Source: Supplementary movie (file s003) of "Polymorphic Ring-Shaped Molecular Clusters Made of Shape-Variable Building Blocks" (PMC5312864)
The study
The authors build two-armed DNA origami blocks (monomers) with a flexible hinge. Single-stranded DNA springs and contacting edges are designed to limit the arm angle to 60-120°. Arm ends can bond by blunt-end stacking; joined blocks are called x-mers, open or closed. There are no cells; this is purified DNA on a mica surface.

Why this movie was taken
To observe blocks on mica in monovalent salt, known from earlier work to weaken DNA-mica binding. The sample is probably M(11,11), the movable monomer with both springs 11 nucleotides long, kept four hours in TAE/Mg2+ buffer with 100 mM NaCl, then imaged by atomic force microscopy in that buffer. Grey level presumably shows height; there is no fluorescent marker. Stated rate 0.02 frames per second (about 50 s per frame); no clock or scale bar is visible. The image position shifts within a black border, and the blue arrowheads are unexplained.

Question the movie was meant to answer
Do the positions of blocks, and the connections between them, change over time on mica in this salt buffer?

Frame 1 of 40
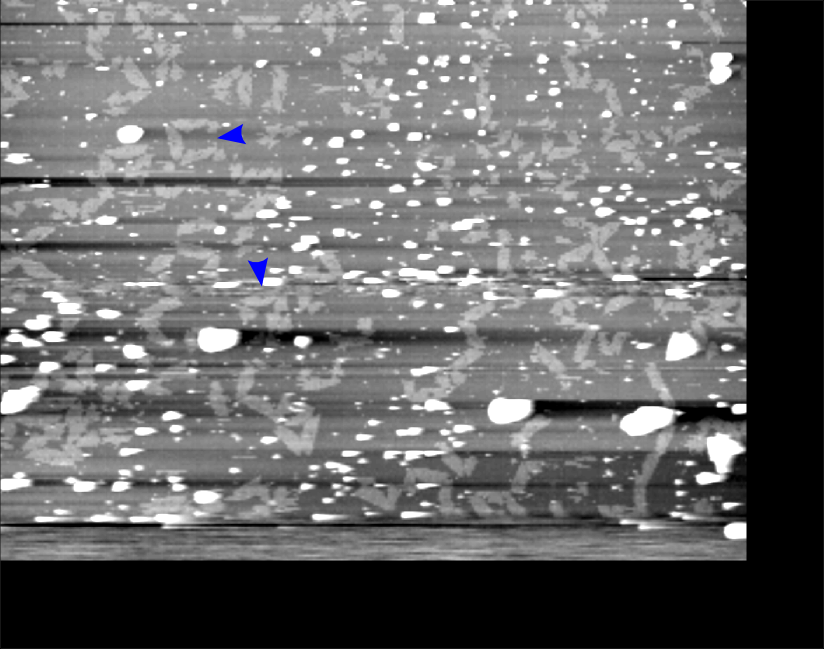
The system is a population of two-armed DNA origami blocks lying on mica in buffer. Each block's arms turn about a flexible hinge, while single-stranded springs, which resist stretching entropically, and contacting edges are meant to hold the angle between 60 and 120°. Blunt helix ends at the arm tips can stack on those of another block, a noncovalent bond that builds open chains or closed rings. DNA and mica are both negatively charged, so Mg2+ normally bridges them; Na+ competes for those sites and, in earlier work, loosened the hold enough for origami to slide. The movie asks whether blocks here shift, part or join.

At the start, many blocks are adsorbed well enough to be imaged, as low plates of similar height: single bars, bent V-like shapes, zigzags and crowded patches. A long, gently bending ribbon near the lower right edge, partly hidden by a tall deposit, is probably an open x-mer, though its joints are unresolved. The much taller particles are too high for a flat origami layer and are probably aggregates or salt. Ragged outlines may mean blocks moved during the roughly 50 s scan, but damage or tip noise would look alike. One frame cannot separate stacked arms from mere neighbours, or show mobility.

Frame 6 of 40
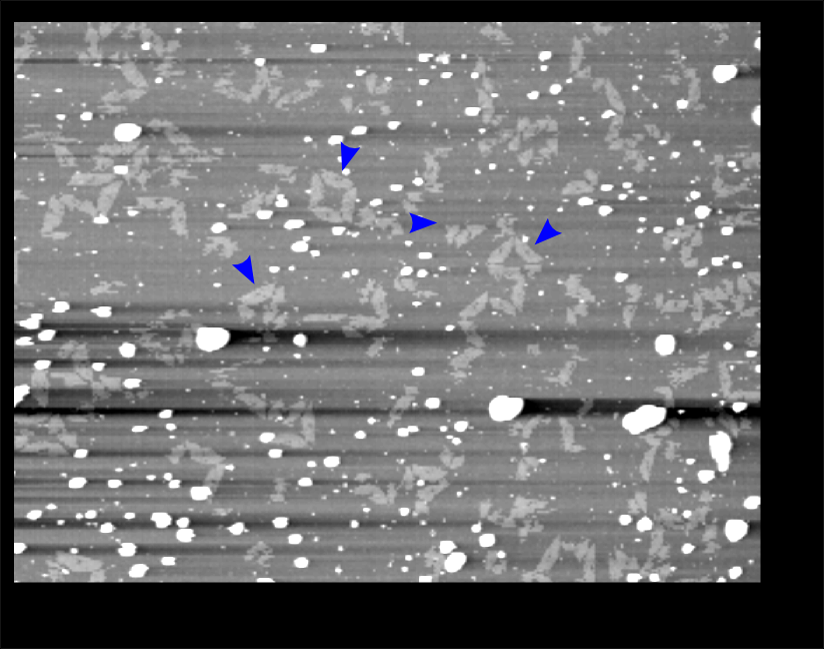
The blocks are mobile on the mica: over roughly four minutes many shift, turn or change outline while the largest deposits keep their positions relative to one another, so stage drift cannot explain it. This fits Na+ weakening the Mg2+ bridges enough for blocks to slide while remaining adsorbed, although the scanning tip may also push them.

Connections probably change too, some within one scan. At the upper arrowhead a four-sided ring is clear by frame 3, faint in frame 4, where the whole scan has low contrast, and clear again in frames 5 and 6. Between it and the right-hand arrowhead, a bent chain folds into a compact closed outline in frame 5 and is only a short zigzag in frame 6. At the right-hand arrowhead, loose pieces in frame 2 become an arch and then a roughly triangular outline. All are candidate closed x-mers, so the arrowheads may be following such assemblies.

The long ribbon beside the tall deposit holds through frame 3, then shortens and lies in pieces, by unstacking, bending, desorption or tip damage. Whether arm ends actually stacked is unresolved, and at about 50 s per scan the intermediate steps are missed.

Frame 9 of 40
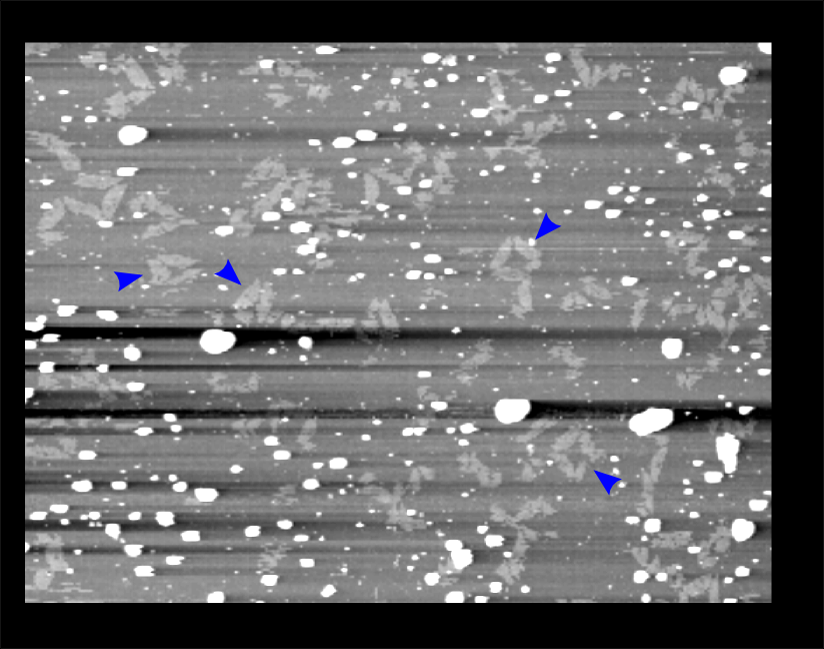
Assemblies lose and regain parts at very different rates, as expected if blocks slide on weakly bridged mica and blunt-end stacks break and re-form. The upper four-sided ring survives one more scan, then loses its outline and by frame 9 has merged into a ragged cluster. The ring-like group near the large left-hand deposit collapses into a compact, bent shape. The long ribbon beside the tall deposit does the reverse: frame 7 shows only a short bar and a stub, yet a full-length ribbon lies at the same place in frames 8 and 9. Its missing parts probably slid or lifted briefly and rejoined, though replacement by other blocks or incomplete imaging is possible.

The right-hand closed outline persists while most of the chain beside it goes. An open zigzag near the upper left has also kept its shape since frame 2, so persistence does not require closure.

New candidate rings appear left of centre and at lower right by frame 9. Below the left-hand deposit, a hooked assembly is intact in frame 7, only a stub in frame 8, and gone in frame 9, while neighbouring particles stay put. Such fast loss suggests desorption or rapid sliding, but the tip may have swept it away.

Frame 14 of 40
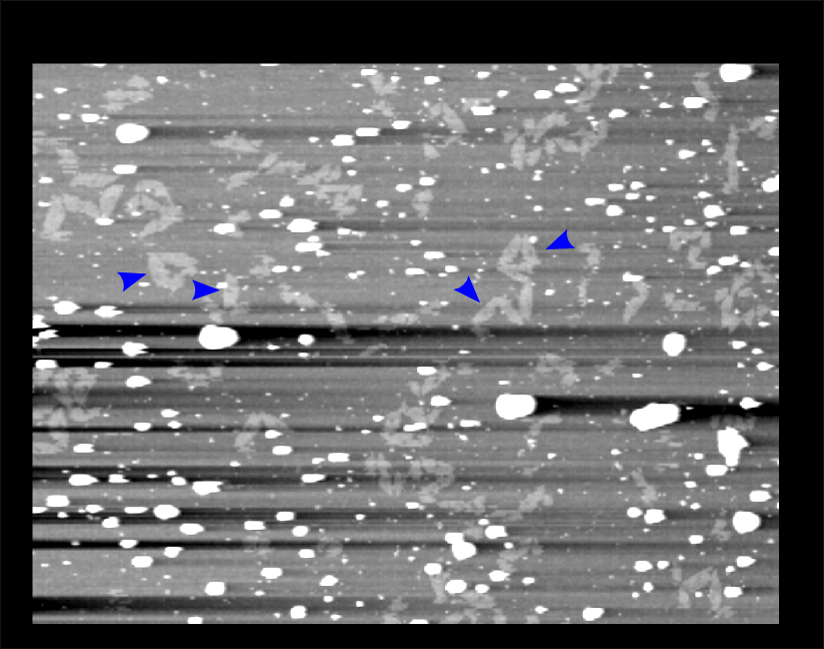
Closed assemblies look unevenly stable. Over about four minutes the right-hand closed outline survives every scan, tightening into a near-triangle. The ring left of centre is open in frame 10, nearly closed in frame 11, reduced to a bar and scattered pieces in frame 12, and back at the same place as a loop in frames 13 and 14. Its arms were probably briefly loosened or lifted rather than lost. A loop has no free ends, so losing one stacked joint need not release a block; that may explain such recovery, though firmer local adsorption could too. The lower-right candidate ring, by contrast, unfolds into an open chain in frame 11 and is then lost, leaving only fragments. The long ribbon beside the tall deposit also breaks from frame 11, leaving its lower piece.

Below the right-hand outline, blocks form a changing group, ending as an angled shape beside a straight arm, so rearrangement can occur next to a lasting assembly. Under the large left-hand deposit, a bent block or short x-mer appears, loses most of one limb in frame 13, then reappears turned and shifted, consistent with sliding or replacement by another. A bar near the lower-left edge tilts in frame 13 and vanishes by frame 14, probably by desorption or tip sweeping. Stacking itself remains unresolved.

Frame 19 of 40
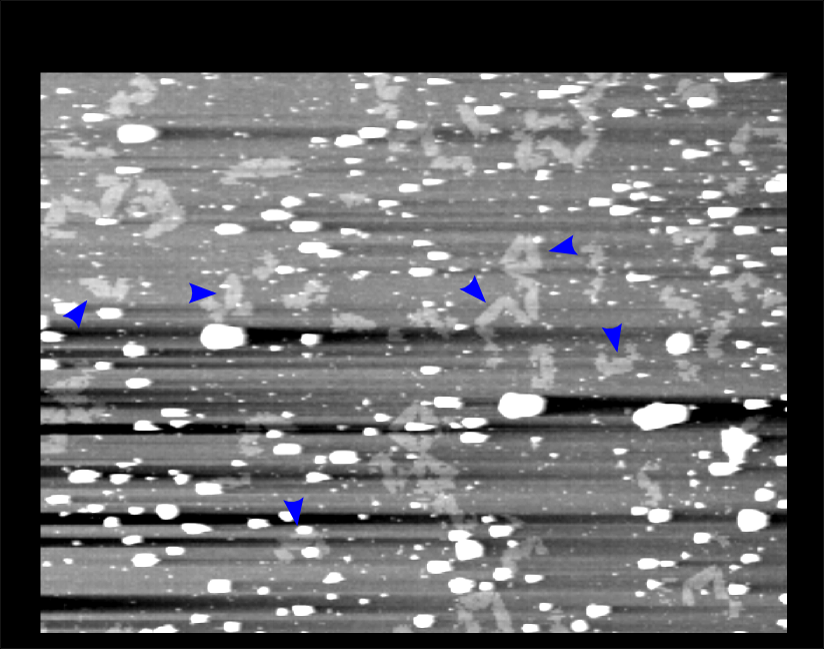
Loop closure alone does not secure an assembly here: the ring left of centre is clear in frame 14, but within one scan it has become an open, ragged shape displaced toward the left edge. It then settles into a compact V, ragged in frame 17 but otherwise little changed through frame 19. Probably one or more stacked joints broke, leaving a bent block or short open x-mer that slid until mica held it again, though tip force or partial desorption could do the same. This weakens my suggestion that having no free ends explains persistence.

The right-hand near-triangle survives, and the angled shape and arm below it now also hold their arrangement, which favours firmer local adsorption, perhaps more Mg2+ bridges, or steadier contacts. Nearby, a newly marked patch reshapes into a small U after frame 15, and ragged material appears at the lower arrowhead in frame 16, probably by sliding or re-adsorption. The bent block below the left-hand deposit is a steady arch in frames 15–17. In frames 18 and 19 a dark scan band hides its middle, but its top and one limb remain in place, so it is probably still adsorbed.

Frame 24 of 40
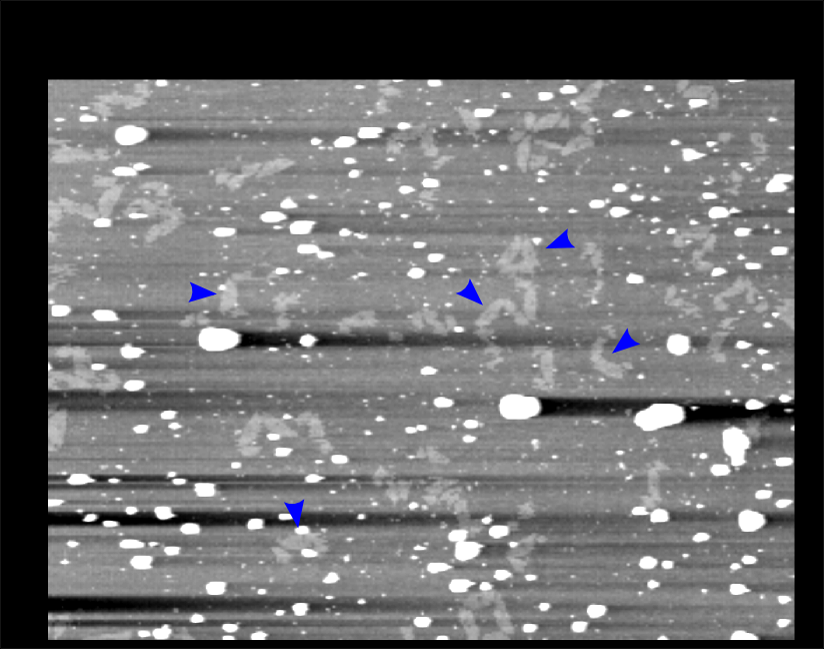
A bent block below the large left-hand deposit gains a neighbour, the clearest candidate here for open x-mer growth. Its top and one limb stay in place in frames 20 and 21, with the middle hidden by a dark scan band, and in frame 22 the same V-shaped block is clear again. A second, ragged piece now lies beside it, still blurred in frame 23 and a defined bent shape by frame 24, so the two almost touch and read as a broad, two-peaked arch. A second block probably slid in or adsorbed and then settled, perhaps stacking at an arm end. An unfolding chain is less likely, because the first block keeps its own shape. Tall particles narrow from frame 22, suggesting a sharper tip, but the second piece keeps changing afterwards.

Loss continues elsewhere. The V near the left edge lasts through frame 22 and is gone in frame 23, despite the better imaging, favouring desorption or tip sweeping. A bent shape at lower right disappears after frame 19. The right-hand near-triangle and the arms below it persist, while the small U opens into an angled shape, so mobility remains local and uneven.

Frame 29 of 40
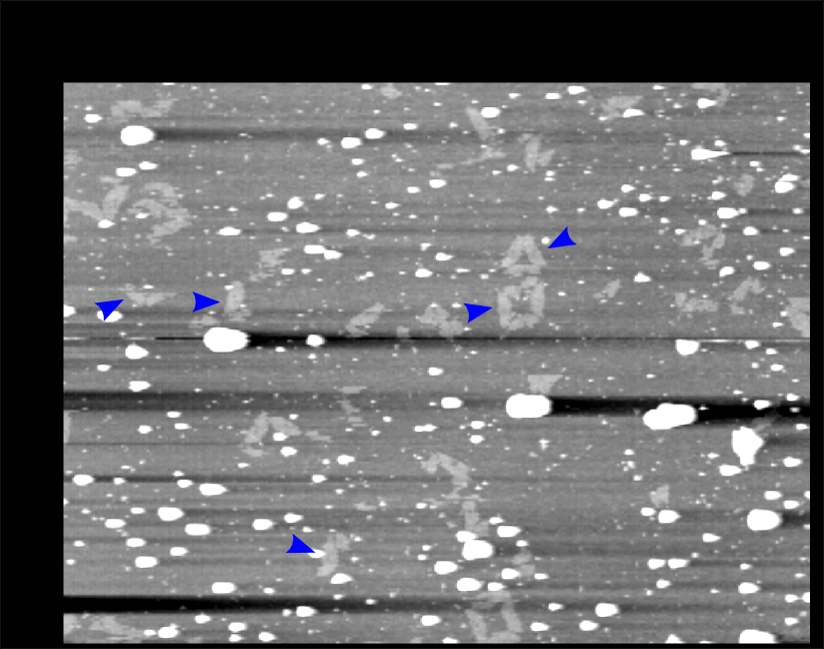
The clearest candidate ring closure so far happens beside the lasting near-triangle. The angled shape and neighbouring arm keep their open, M-like arrangement through frame 26. In frame 27 the free limb of the angled shape folds inward while the neighbouring arm stays put, and in frame 28 they already read as a four-sided loop, unchanged in frame 29. An open pair of two-armed blocks may thus have closed by swinging one end round until the remaining arm ends stacked, giving a closed dimer, but simple contact would look similar.

Connections also fail. The arch below the left-hand deposit splits by frame 25. Its second part lies detached and turned in frame 26 and is reduced to faint streaks in frame 27, while the remaining bent block shifts and tilts in frame 28 and returns to a V. This favours two blocks over one unfolded chain, held by a weak contact if any. Near the left edge, a loop-like assembly appears in frame 26, opens, and is reduced to fragments by frame 29.

The small U and several upper and left-edge patches also disappear. Block-covered area falls by roughly a quarter between frames 24 and 29, so loss now outpaces arrival, probably through desorption or tip sweeping.

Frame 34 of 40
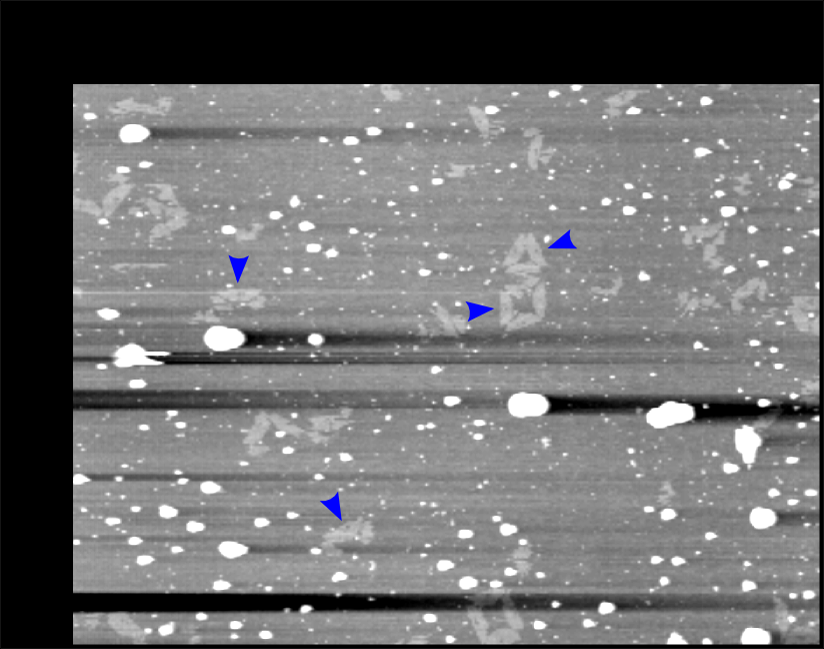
The closed assemblies hold while their surroundings keep turning over. The near-triangle and the candidate dimer loop below it keep their outlines through all five scans, the loop only skewing slightly. The loop is therefore not a one-scan chance contact, which strengthens the case for ring closure, although firm adsorption could also hold two unbonded blocks together. A large four-sided loop at the bottom edge, partly hidden by a dark scan band, also persists.

Below the large left-hand deposit, the V gains a neighbour again in frame 30, possibly from fragments beside it. The pair lasts through frame 34 and so outlives the earlier arch, but stacking is unproven. The bar above that deposit spreads into a bent shape by frame 30, and the block at the lower arrowhead opens into an arch, then collapses into a ragged cluster.

The lower central zigzag is gone by frame 31. Twice, a tall particle disappears as a similar one appears far along the same scan lines: one from the right side in frame 30, and one beside the zigzag's site in frame 31. The tip therefore probably sweeps material and may cause some block losses.

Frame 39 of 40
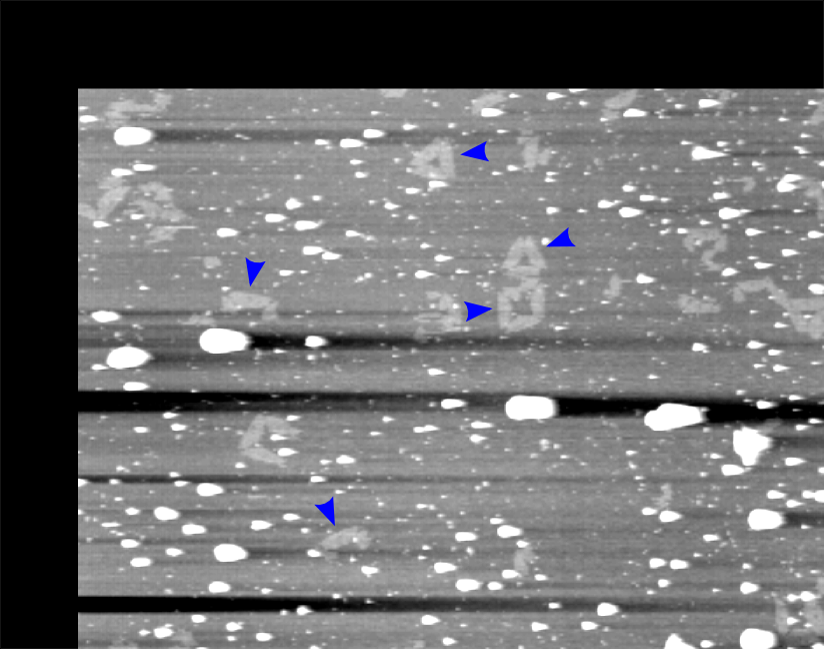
A new candidate closed x-mer appears while one long-lasting loop is lost. Near the upper arrowhead, streaky fragments lie in frame 35, and a compact near-triangle is there in frame 36 and stays to frame 39. Loosely held pieces may have settled and joined, or an already closed assembly may have landed; a bar nearby disappears in the same interval and might have supplied material. At the bottom edge, the large four-sided loop is intact in frame 35 and wholly gone in frame 36, while neighbouring particles stay put. A closed outline can therefore be lost between two scans, by desorption or sweeping. The older near-triangle and candidate dimer loop persist. Block-covered area now stays roughly level, so arrivals about balance losses.

Open contacts also change. Below the large left-hand deposit, the V keeps its neighbour through frame 37 but is alone in frame 38, and by frame 39 has widened into a C-like shape, perhaps by hinge motion or gaining a fragment. Toward the right edge, an arch reaches the next block in frame 39, a possible open x-mer. Yet the open zigzag near the upper left and a Z-shaped group toward the right keep their shapes, so openness alone does not predict loss. Particles stretched along the scan in frames 38–39 make late outlines less certain.

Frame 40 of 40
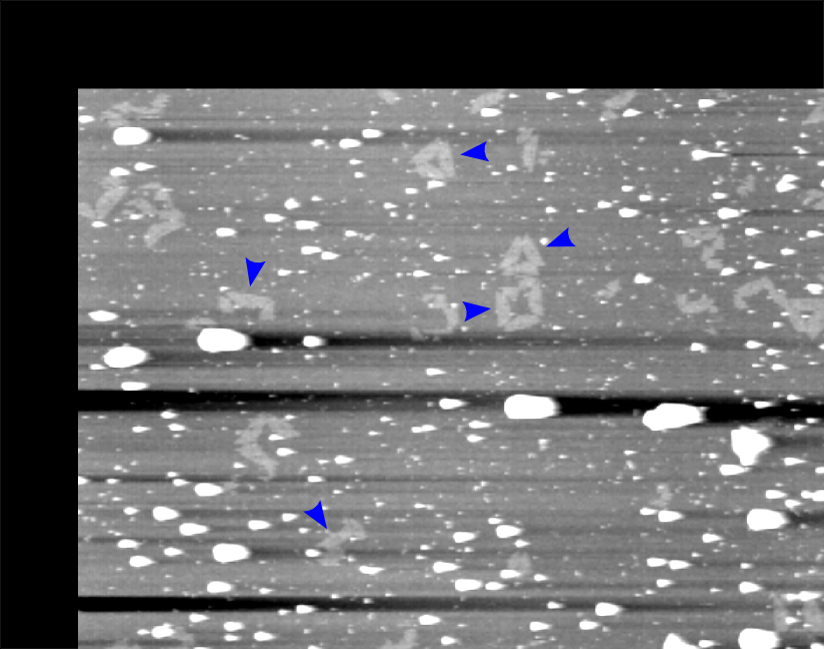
The open assemblies are still rearranging in the last scan while the three marked closed outlines hold. Below the large left-hand deposits, the C-like shape straightens: its lower limb swings downward, leaving a long hook with a shallow lower bend. A single block has only two arms, so three segments suggest a short open x-mer or a block plus a fragment, with the lower bend perhaps a loose junction rather than a hinge held to 60-120°. At the lower arrowhead, the compact patch spreads into a Z-like shape, probably as weakly held parts slide or turn. Tall particles look about as blurred as in the previous scan, so a change of tip does not explain the swung limb.

Over the movie, positions and apparent connections do change on mica in this salt, unevenly from block to block. The longest-lived assemblies include closed outlines but also an open zigzag at the upper left and a Z-shaped group toward the right, and some rings were lost. Stacking, local adsorption and tip force cannot be separated here.

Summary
Two-armed DNA origami blocks turn about hinges restrained by springs and contacting edges, and their arm ends can bond by blunt-end stacking. Mg2+ bridges hold them to mica; Na+ probably weakens those bridges so blocks can slide, as in other origami on mica (PMC8252642). At the stated rate, the movie lasts about 33 minutes.

Blocks shifted, turned or vanished within the first 4 minutes, and one small ring closed and opened again within two scans. A long ribbon fell to pieces, was full length again by about 6 minutes, then broke for good near 8. A ring left of centre all but vanished, returned by 10 minutes and opened near 12. Below the large left-hand deposit, a bent block gained a neighbour by about 17 minutes, lost it by about 22, then paired again from about 24 to 30. Beside the lasting near-triangle, an open arrangement folded into a four-sided loop, a candidate closed dimer, by about 22 minutes; both outlines held to the end. Near 29 minutes another near-triangle appeared and a large bottom-edge loop was lost. In the region common to all scans, block-covered area roughly halved between frames with similar apparent particle widths (about 11% in frame 10, 6% in frame 37), through desorption, tip sweeping or both.

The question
Partly answered. Positions clearly change: blocks move, reorient, appear and disappear while large deposits keep their relative positions (frames 1–9, 19–24, 39–40), which excludes stage drift as the sole cause. Mobility is uneven, since some outlines barely move.

Connections appear to change. The best evidence is the loop closing in frames 26–28 and persisting to frame 40, the small ring present only in frame 5, the ring opening in frames 14–15, and the second part that joins and leaves in frames 22–27 and again in frames 30–38. Individual stacked joints are unresolved, scans are 50 s apart, and there is no salt control or measure of tip force. Tall particles twice moved far along a scan line (frames 29–31), and scanning can break even strong noncovalent bonds (PMC7496922). Neither bonding nor Na+ as the cause is proven.

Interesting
1. Lifetime did not simply follow closure. The near-triangle and dimer loop lasted, but so did an open zigzag at upper left (from frame 2) and a Z-shaped group toward the right (from about frame 5), while a four-sided loop seen for many scans was lost whole between frames 35 and 36. Local adsorption may matter as much as having no free ends. Moderately sure of the pattern, unsure of the cause. Test: measure lifetimes of open and closed x-mers at several tip forces, and after unscanned intervals.

2. Some persistent outlines look triangular, although simple end-to-end rings of two-armed blocks have an even number of arms. They could be strongly skewed dimers, overlapping arms or damaged blocks. Low confidence at this resolution. Test: high-resolution AFM with one arm tagged per block, or electron microscopy.

3. The dimer loop closed from an open arrangement that had held its shape for about twelve scans, as its free limb folded inward while the neighbouring arm stayed put. Held blocks may favour closure by keeping partners together until a loose arm swings round. Low confidence, from one example. Test: faster scanning of open dimers, including ones whose ends are blocked against stacking.

